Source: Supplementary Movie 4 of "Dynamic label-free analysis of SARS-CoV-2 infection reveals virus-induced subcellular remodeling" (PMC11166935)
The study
The authors film living U2OS-ACE2 cells (human cell line carrying the ACE2 receptor) by label-free holotomographic microscopy, which maps refractive index, and use machine learning to outline cells and organelles. They compare uninfected cells, cells infected with SARS-CoV-2 (Wuhan or Omicron BA.1) and cells expressing the fusogenic protein Syncytin-1.

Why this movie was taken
It is one of seven movies of the uninfected control (label "M", presumably mock). There is no fluorescent stain; colours are computed masks. Left: masks over the refractive index signal, with nuclei cyan, nucleoli magenta, mitochondria red, lipid droplets green; white lines are apparently the cell segmentation. Right: the same field, refractive index alone (grey). Images are maximal projections from -2 to +6 µm around focus. One image every 12 min; printed clock 00h00 to 47h48. Scale bar 20 µm.

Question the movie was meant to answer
In uninfected cells, how do the cells and their nuclei, nucleoli, mitochondria and lipid droplets look and behave over about two days, as a baseline for the other conditions?

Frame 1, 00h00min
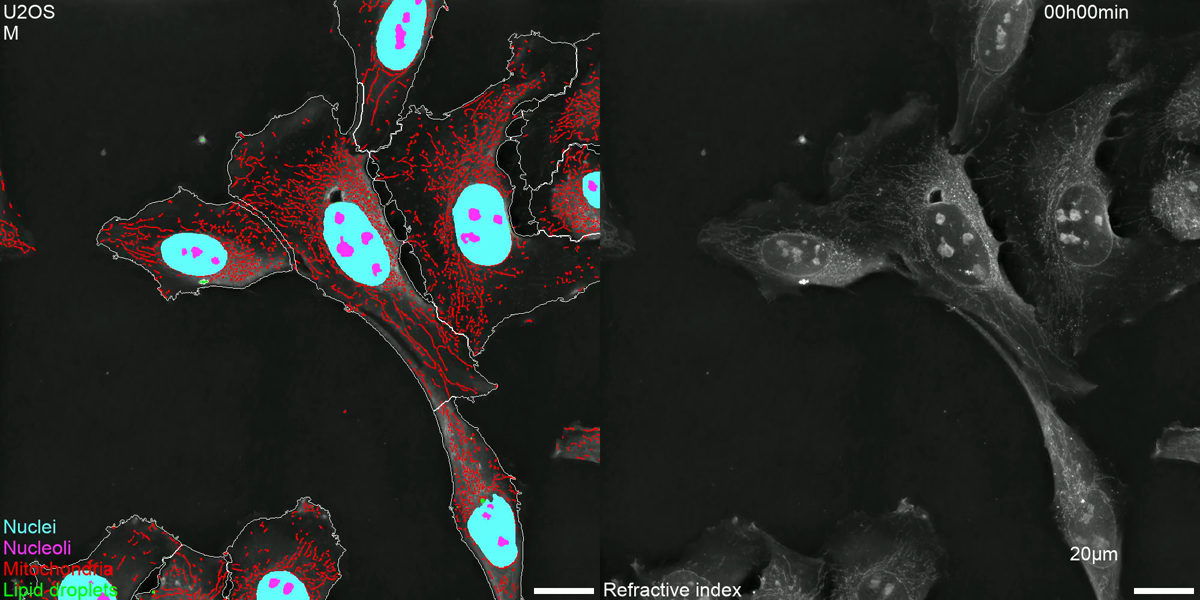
These are U2OS osteosarcoma cells, flat, adherent and motile. They carry ACE2, but with no virus here there should be no spike to engage it and drive fusion. Contrast comes from refractive index, roughly the local dry mass: nucleoli, packed with RNA and protein for ribosome assembly, and lipid droplets, which store neutral fat, stand out, while watery compartments look dark. Over two days, a healthy population should migrate, grow and divide, remodelling its mitochondria by transport, fission and fusion. The movie asks how much of this change is normal, so that infection- or Syncytin-1-induced changes can be recognised.

At the start, the cells are sparse and apparently in interphase: none is rounded for mitosis, and each fully visible cell has one smooth oval nucleus with several compact nucleoli. Neighbours touch but remain separate, with gaps along the central border. Mitochondria crowd around the nuclei and radiate outward, becoming long filaments in the central cell's drawn-out extension, probably aligned along microtubules; the mask may break continuous tubules into short pieces. Lipid droplets are scarce, the clearest lying beside the left cell's nucleus, so little fat is stored. The low-index pocket against the central nucleus is probably a fluid-filled vacuole, and a single one does not by itself indicate stress.

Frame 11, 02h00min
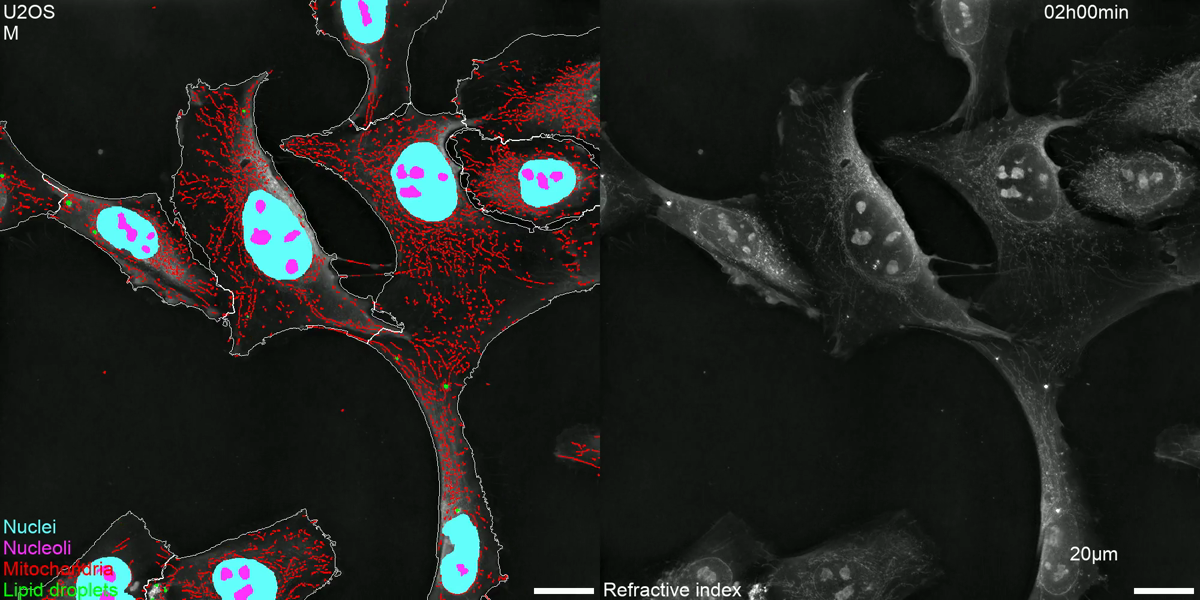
The cells are migrating and rearranging their contacts, as motile cells probably do by actin-driven protrusion and actomyosin contraction. The central cell spreads broad lamellae away from its right neighbour, and its nucleus advances about 27 µm in two hours. From about 01h24 the small gaps between these two cells have become one large opening. Thin strands still span it, probably membrane tethers left as adhesions peel apart; the mitochondrial mask on them may simply be tracing dense strands. The left cell stretches outward and touches another cell.

The right cell meets the long lower cell, and no outline now separates them. Their nuclei remain far apart, so this is more likely lost segmentation than fusion, but only later separation would settle it.

Mitochondria fill the new protrusions, while nuclei stay smooth and nucleoli compact, with no mitosis. The central cell's vacuole-like pocket shrinks to a narrow slit but is still present at 02h00, so its volume can change within an hour while the cell stays well spread. Lipid droplets remain sparse and scattered.

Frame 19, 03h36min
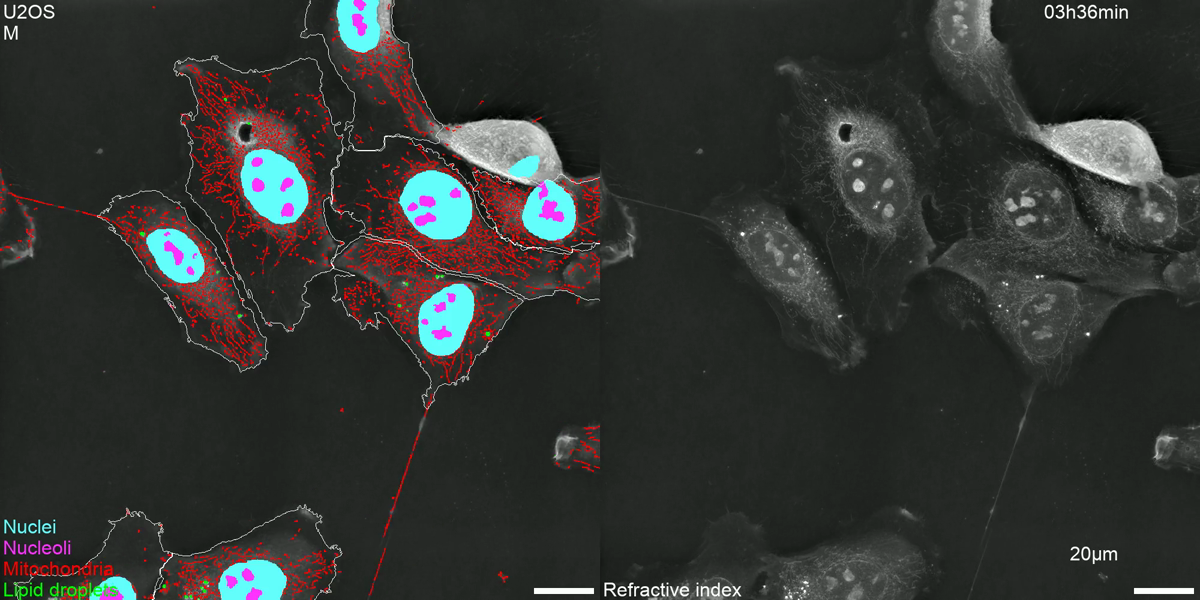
The lower cell detaches its rear and recoils toward its neighbours, probably because adhesions gave way and actomyosin tension pulled the stretched body forward. Its nucleus travels nearly 80 µm, mostly by 03h00, and the cell leaves a long tether behind. It becomes compact and dense, then respreads beneath the right cell, its nucleus broadening as it flattens. The mitochondrial mask on the tether does not prove mitochondria are there. The cell's clean separation from its neighbour settles the earlier question: the outlines had merged, but the cells had not fused.

The left cell's broad bridge to the cell at its outer side also thins to a tether by 03h36. Between 03h24 and 03h36, the flat upper-right cell apparently contracts into a thick, dense body. Similar recoil, mitotic rounding or stress could explain this, and no chromosomes are visible to decide.

The central cell's pocket swells again from about 02h24 into a sharp, round, fluid-like space that persists to 03h36, probably a vacuole that can lose and regain volume.

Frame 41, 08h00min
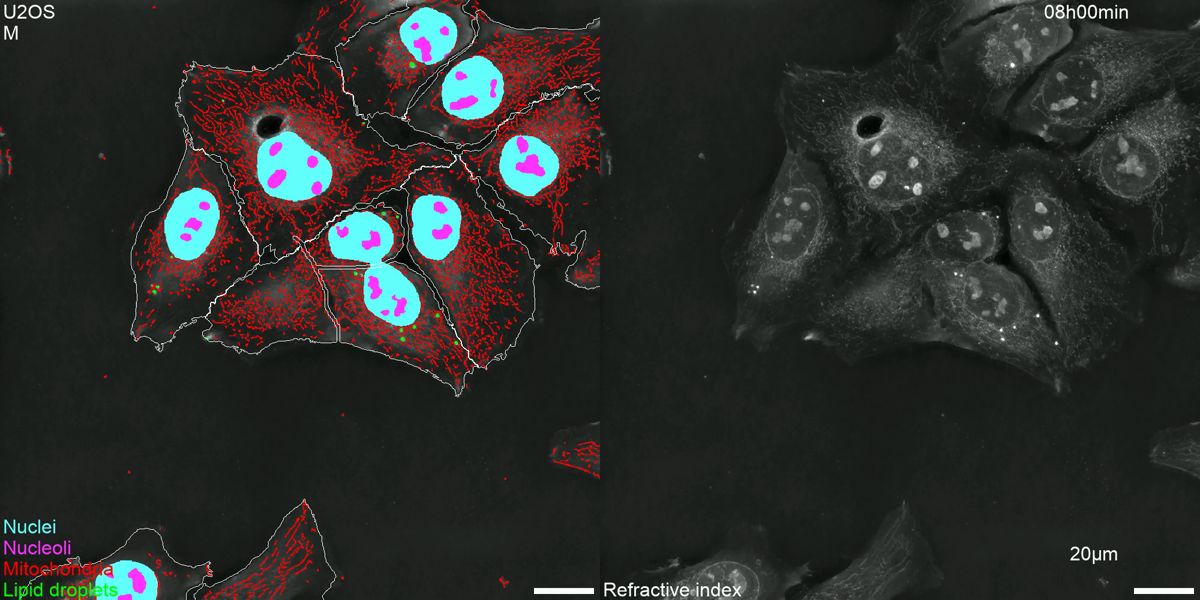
Two cells divide in succession, and their chromosomes are visible. The dense body that was ambiguous at 03h36 is a smooth sphere by 03h48 and two joined spheres, each with a dense chromosome mass, by 04h00, so it was rounding for mitosis. Its daughters stay joined while they elongate, and by 05h24 they are flat, nucleolated cells along the colony's upper side. The right-hand cell then pulls in its margins, is a sphere by 04h36 and is furrowed by 04h48, with one chromosome band in each half. Its daughters settle against the lower cell, and by 05h24 both have small nuclei with nucleoli. This is early G1, when daughters re-adhere and rebuild their nucleoli. By 07h12 the left daughter of this second pair has probably spread a broad, mitochondria-filled lamella; the nucleus-free compartment outlined at 08h00 is probably that lamella, and the touching nuclear masks are weak evidence for fusion.

The surrounding cells also close ranks, turning scattered neighbours into a compact island with narrow gaps, while the long tethers disappear.

The central cell's vacuole shrinks until about 05h00, then enlarges and presses close to the nucleus, suggesting reversible fluid exchange or membrane fusion. Lipid droplets remain few.

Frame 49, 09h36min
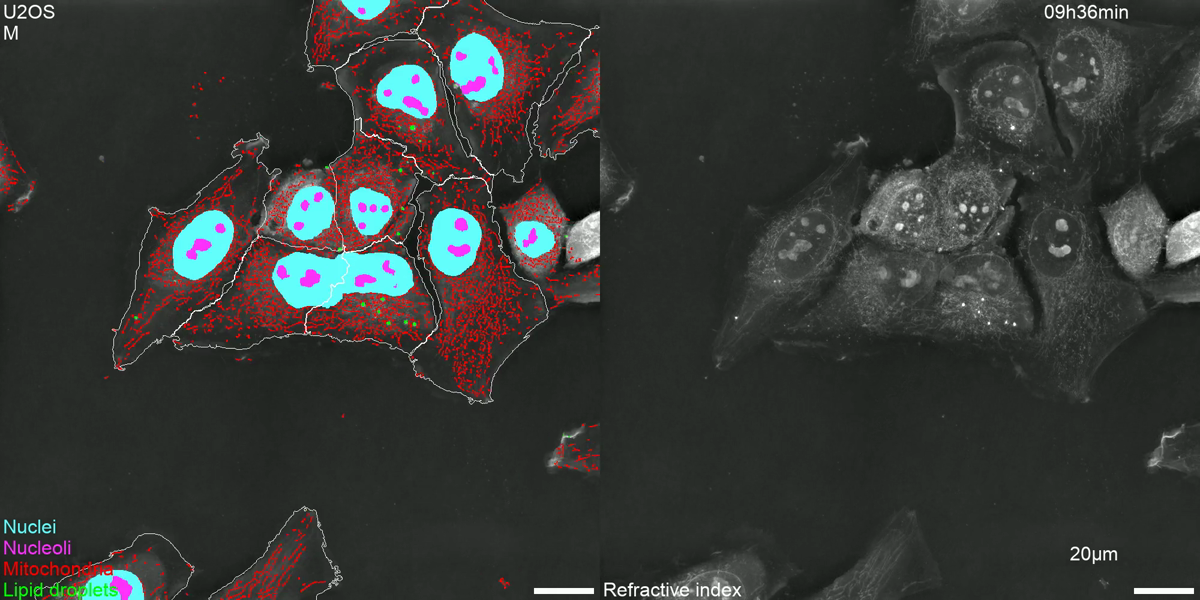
Two neighbours enter mitosis almost together, again with chromosomes visible. The central cell is flat with intact nucleoli at 08h12. By 08h36 it has rounded up, still tied to its surroundings by thin strands, with a dense chromosome plate at metaphase; the nucleolar mask wrongly labels that plate. At 08h48 a furrow separates two daughters, each with its own chromosome mass. One respreads by 09h00, the other later. By 09h24 both have nuclei with several small, round nucleoli, probably rebuilding around rDNA as transcription resumes. The pocket persists through division into one daughter, further evidence that it is benign. The missing mitochondrial mask probably reflects rounding and density rather than organelle loss.

The right-hand cell rounds by 08h48, carries a dense plate-like band at 09h00 and is two bodies joined by a thin bridge at 09h12; by 09h36 one daughter is respreading around a small nucleus while the other stays dense.

The left daughter of the second early division moves its nucleus into the formerly nucleus-free compartment, supporting the lamella reading. The adjacent nuclei stay in separately outlined cells, so nothing indicates fusion.

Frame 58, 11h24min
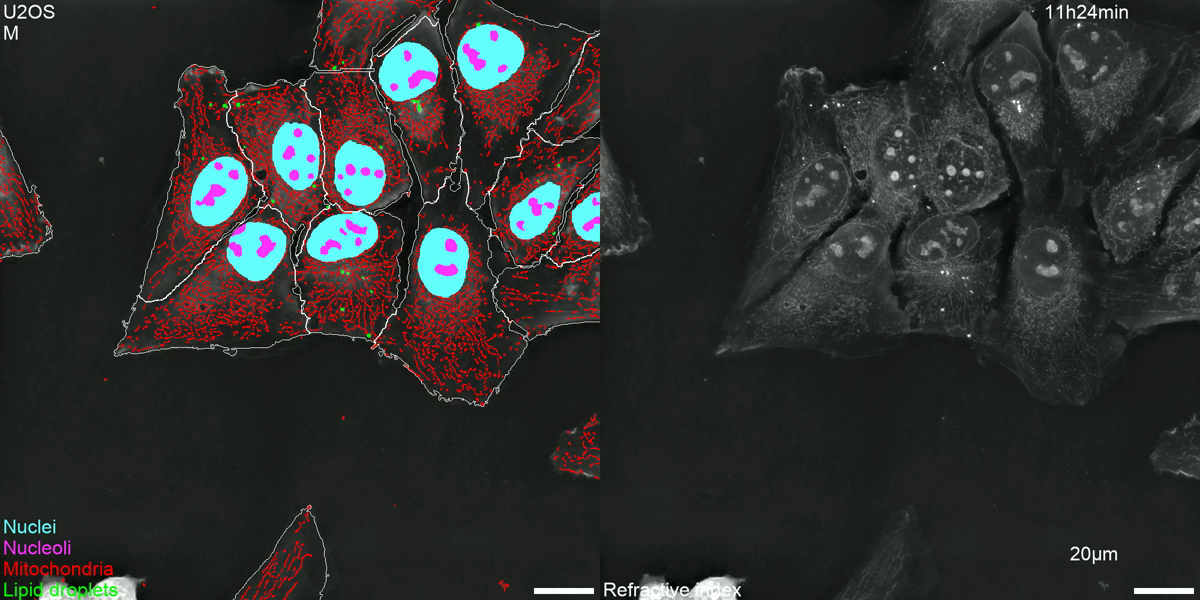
The newly divided cells are now in early G1, re-adhering and growing into flat interphase cells. The central cell's two daughters flatten and extend lamellae into the free space between their neighbours, probably by actin-driven protrusion. Their nuclei enlarge, the left one lengthening from about 19 to 23 µm and the right one gaining about 70% in area, as expected when chromatin decondenses, nuclear import resumes and the cell flattens. Their nucleoli remain small and round, unlike the lobed ones next door, so nucleolar fusion probably lags. Mitochondria now register throughout both daughters, confirming that they were masked by thickness, not lost. The low-index pocket persists in the left daughter.

The right-hand dense partner flattens by 10h00 and shows its own nucleus, completing that division. At the lower edge, a flat cell rounds up between 10h12 and 10h24 and is two dense bodies by 10h48, so it probably divided, though the field cuts it off.

The two lower cells' abutting nuclei separate by 10h00 and a gap opens between the cells by 11h12, so they were only crowded or overlapping, not fused. Lipid droplets remain few.

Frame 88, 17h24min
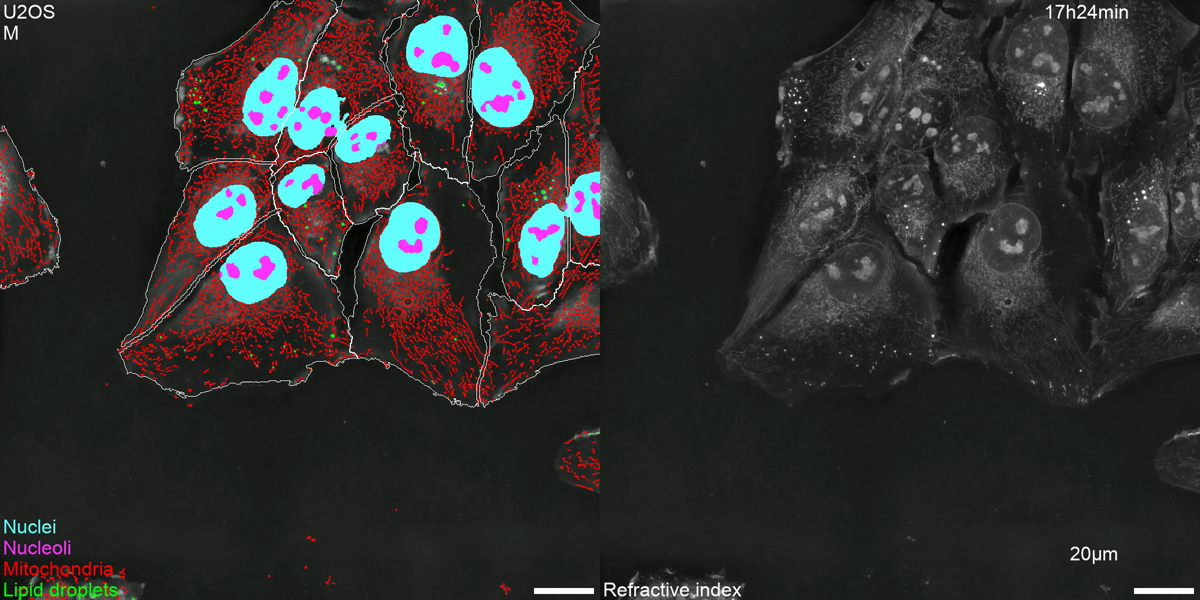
Proliferation continues: the lower-middle cell divides and its two daughters rebuild interphase nuclei. It is flat with lobed nucleoli at 12h24, its nucleolar pattern has broken up as it contracts at 13h12, and at 13h36 it is furrowing around two separated chromosome masses. One daughter respreads first; by 14h24 nucleoli are re-forming, and by 15h24 both are flat with mitochondria registering again. At the top, another cell rounds by 11h36, carries a plate at 11h48, separates its chromosomes by 12h00 and is two bodies at 12h12; its daughters are flat and nucleolated by about 13h00.

Mitotic retraction frees space, and the flanking cells spread into it, meeting below the daughters by 14h24; a cleft later reopens. The right daughter then migrates upward, bringing its nucleus against those of the older daughters. Largely separate outlines argue for crowding, not fusion.

The newest daughters already show some irregular nucleoli by 17h24, whereas the older pair keeps several rounded ones, so the earlier idea of lagging nucleolar fusion is not general. Lipid droplets are more numerous from about 13h00, with roughly 40 masked in the field against about 20 at 09h36, and the clearest group lies at the upper-left cell's outer margin; that is still only a few per cell.

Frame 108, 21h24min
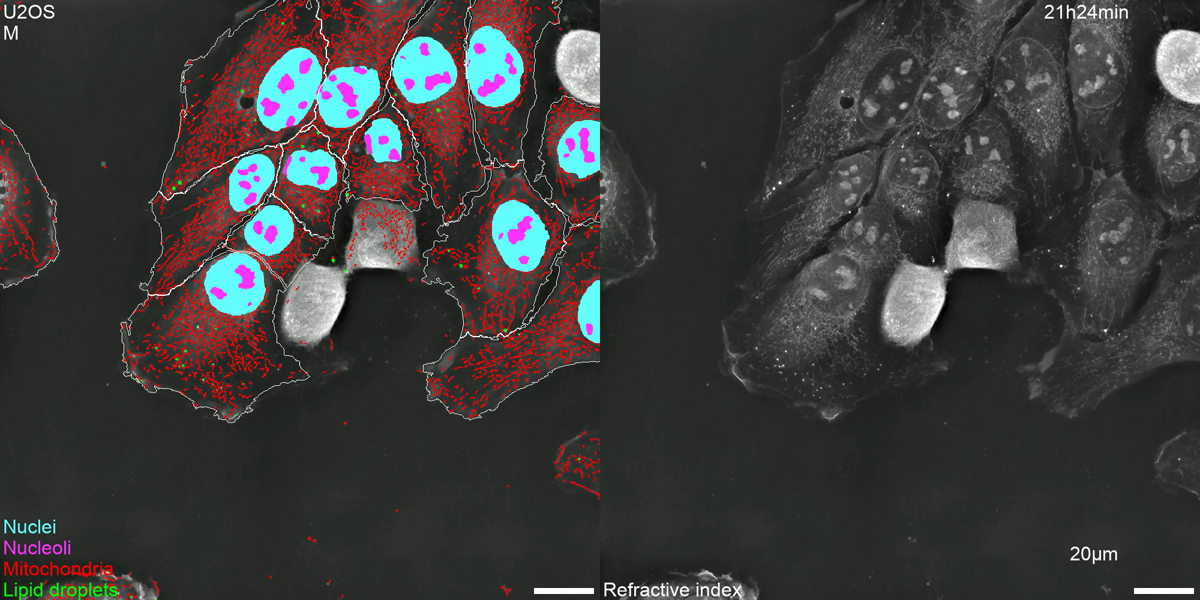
Division continues, with two cells going through mitosis in view. The cell at the colony's left edge thickens by 18h00 with its nucleolated nucleus intact, has rounded around a chromosome plate at 18h12 and is furrowed at 18h24 with one chromosome band in each half. By 18h48 its daughters are respreading around small nuclei with nucleoli, and by 19h24 they are flattening, as expected in early G1.

The large lower cell is still flat with nucleoli at 20h48, yet at 21h00 it is a spindle-shaped body with a metaphase plate, at 21h12 it furrows between two chromosome bands, and at 21h24 two dense daughters remain joined by a narrow bridge. Its broad lamella has retracted, opening a gap. The missing nuclear masks reflect dense, newly divided cells whose nuclei are not yet recognised. A round, dense cell at the upper-right edge is probably mitotic too, but the field cuts it off and no chromosomes are visible.

Two crowded daughters' nuclear masks join briefly at 18h00 and later separate, arguing against fusion. The upper-left cell's droplet cluster thins. This cell is the daughter that kept the low-index pocket at 08h48, and the pocket is now clear and round beside its nucleus, so the vacuole has lasted at least half a day after division.

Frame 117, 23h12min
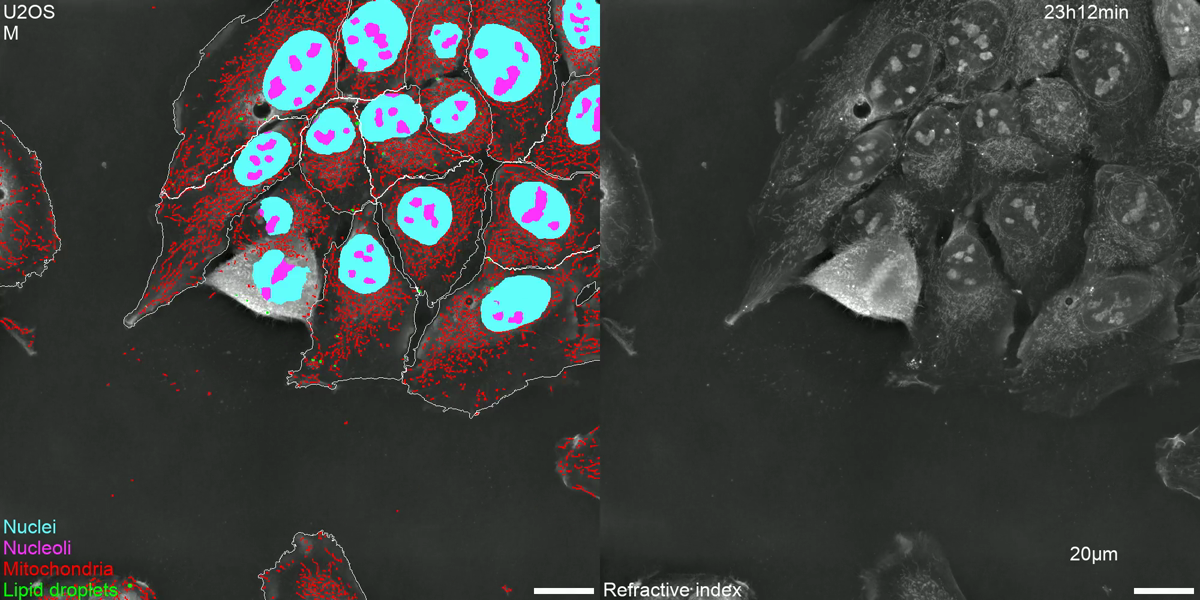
Division continues through the colony, and one cell gives a clear view of mitosis. The upper-middle cell has rounded by 22h24, carries a dense metaphase plate at 22h36 and becomes two cells with separate chromosome masses by 22h48. By 23h12 both daughters are flat, with small, nucleolated nuclei, and the gap left by the rounded mother has largely closed.

The lower pair's re-adhesion completes their division: small nuclei register at 21h36, and by 22h00 they are larger, with several nucleoli in flat, mitochondria-filled cells. Their spreading, together with the right-hand cell migrating inward, closes the lower opening. The upper-right edge cell is two joined bodies at 21h36, with a dense chromosome mass in the one that is in view, so it divided too.

The large lower-left cell is flat with nucleoli at 22h48, has contracted and lost them by 23h00, and is dense at 23h12 with a blurred band across it, probably a chromosome plate, so it is entering mitosis. The upper-left vacuole enlarges without any apparent deterioration of its cell.

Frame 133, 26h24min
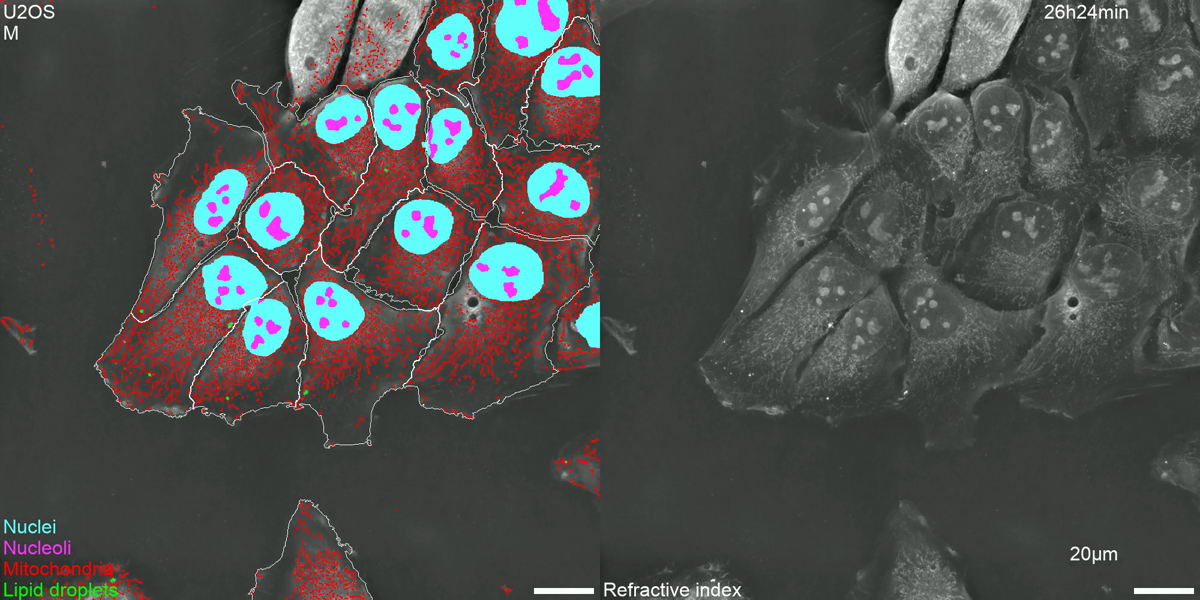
The lower-left cell completes division. At 23h24 it is furrowing with one chromosome band in each half, by 23h36 it is two bodies, and by 24h12 two new nuclei with several nucleoli lie in its territory, beside the unchanged nucleus of its neighbour. The daughters then spread into broad, mitochondria-filled lamellae, and the lower-middle cell pushes a new protrusion into free space, so re-adhesion quickly restores the colony's front.

At the top, two large flat neighbours enter mitosis within about half an hour of each other. Traced back, they appear to be the sisters born from the central cell at 08h48, so their cell cycles have stayed nearly in step for about 18 hours. The right sister's nucleoli fade by 26h00, it has contracted around dense chromatin at 26h12, and two comb-like bands at 26h24 suggest its chromosomes are separating. The left sister is still flat with nucleoli at 26h12 and dense by 26h24, with no plate yet; the low-index spot in it is the vacuole it carried through interphase. A neighbour extends a ragged lamella into the vacated space.

The central cell's dark, crescent-shaped margin, either a gap or very thin lamella, fills with mitochondria by 26h24. The lower-right cell's vacuole enlarges while its nucleus stays intact, and droplets remain few.

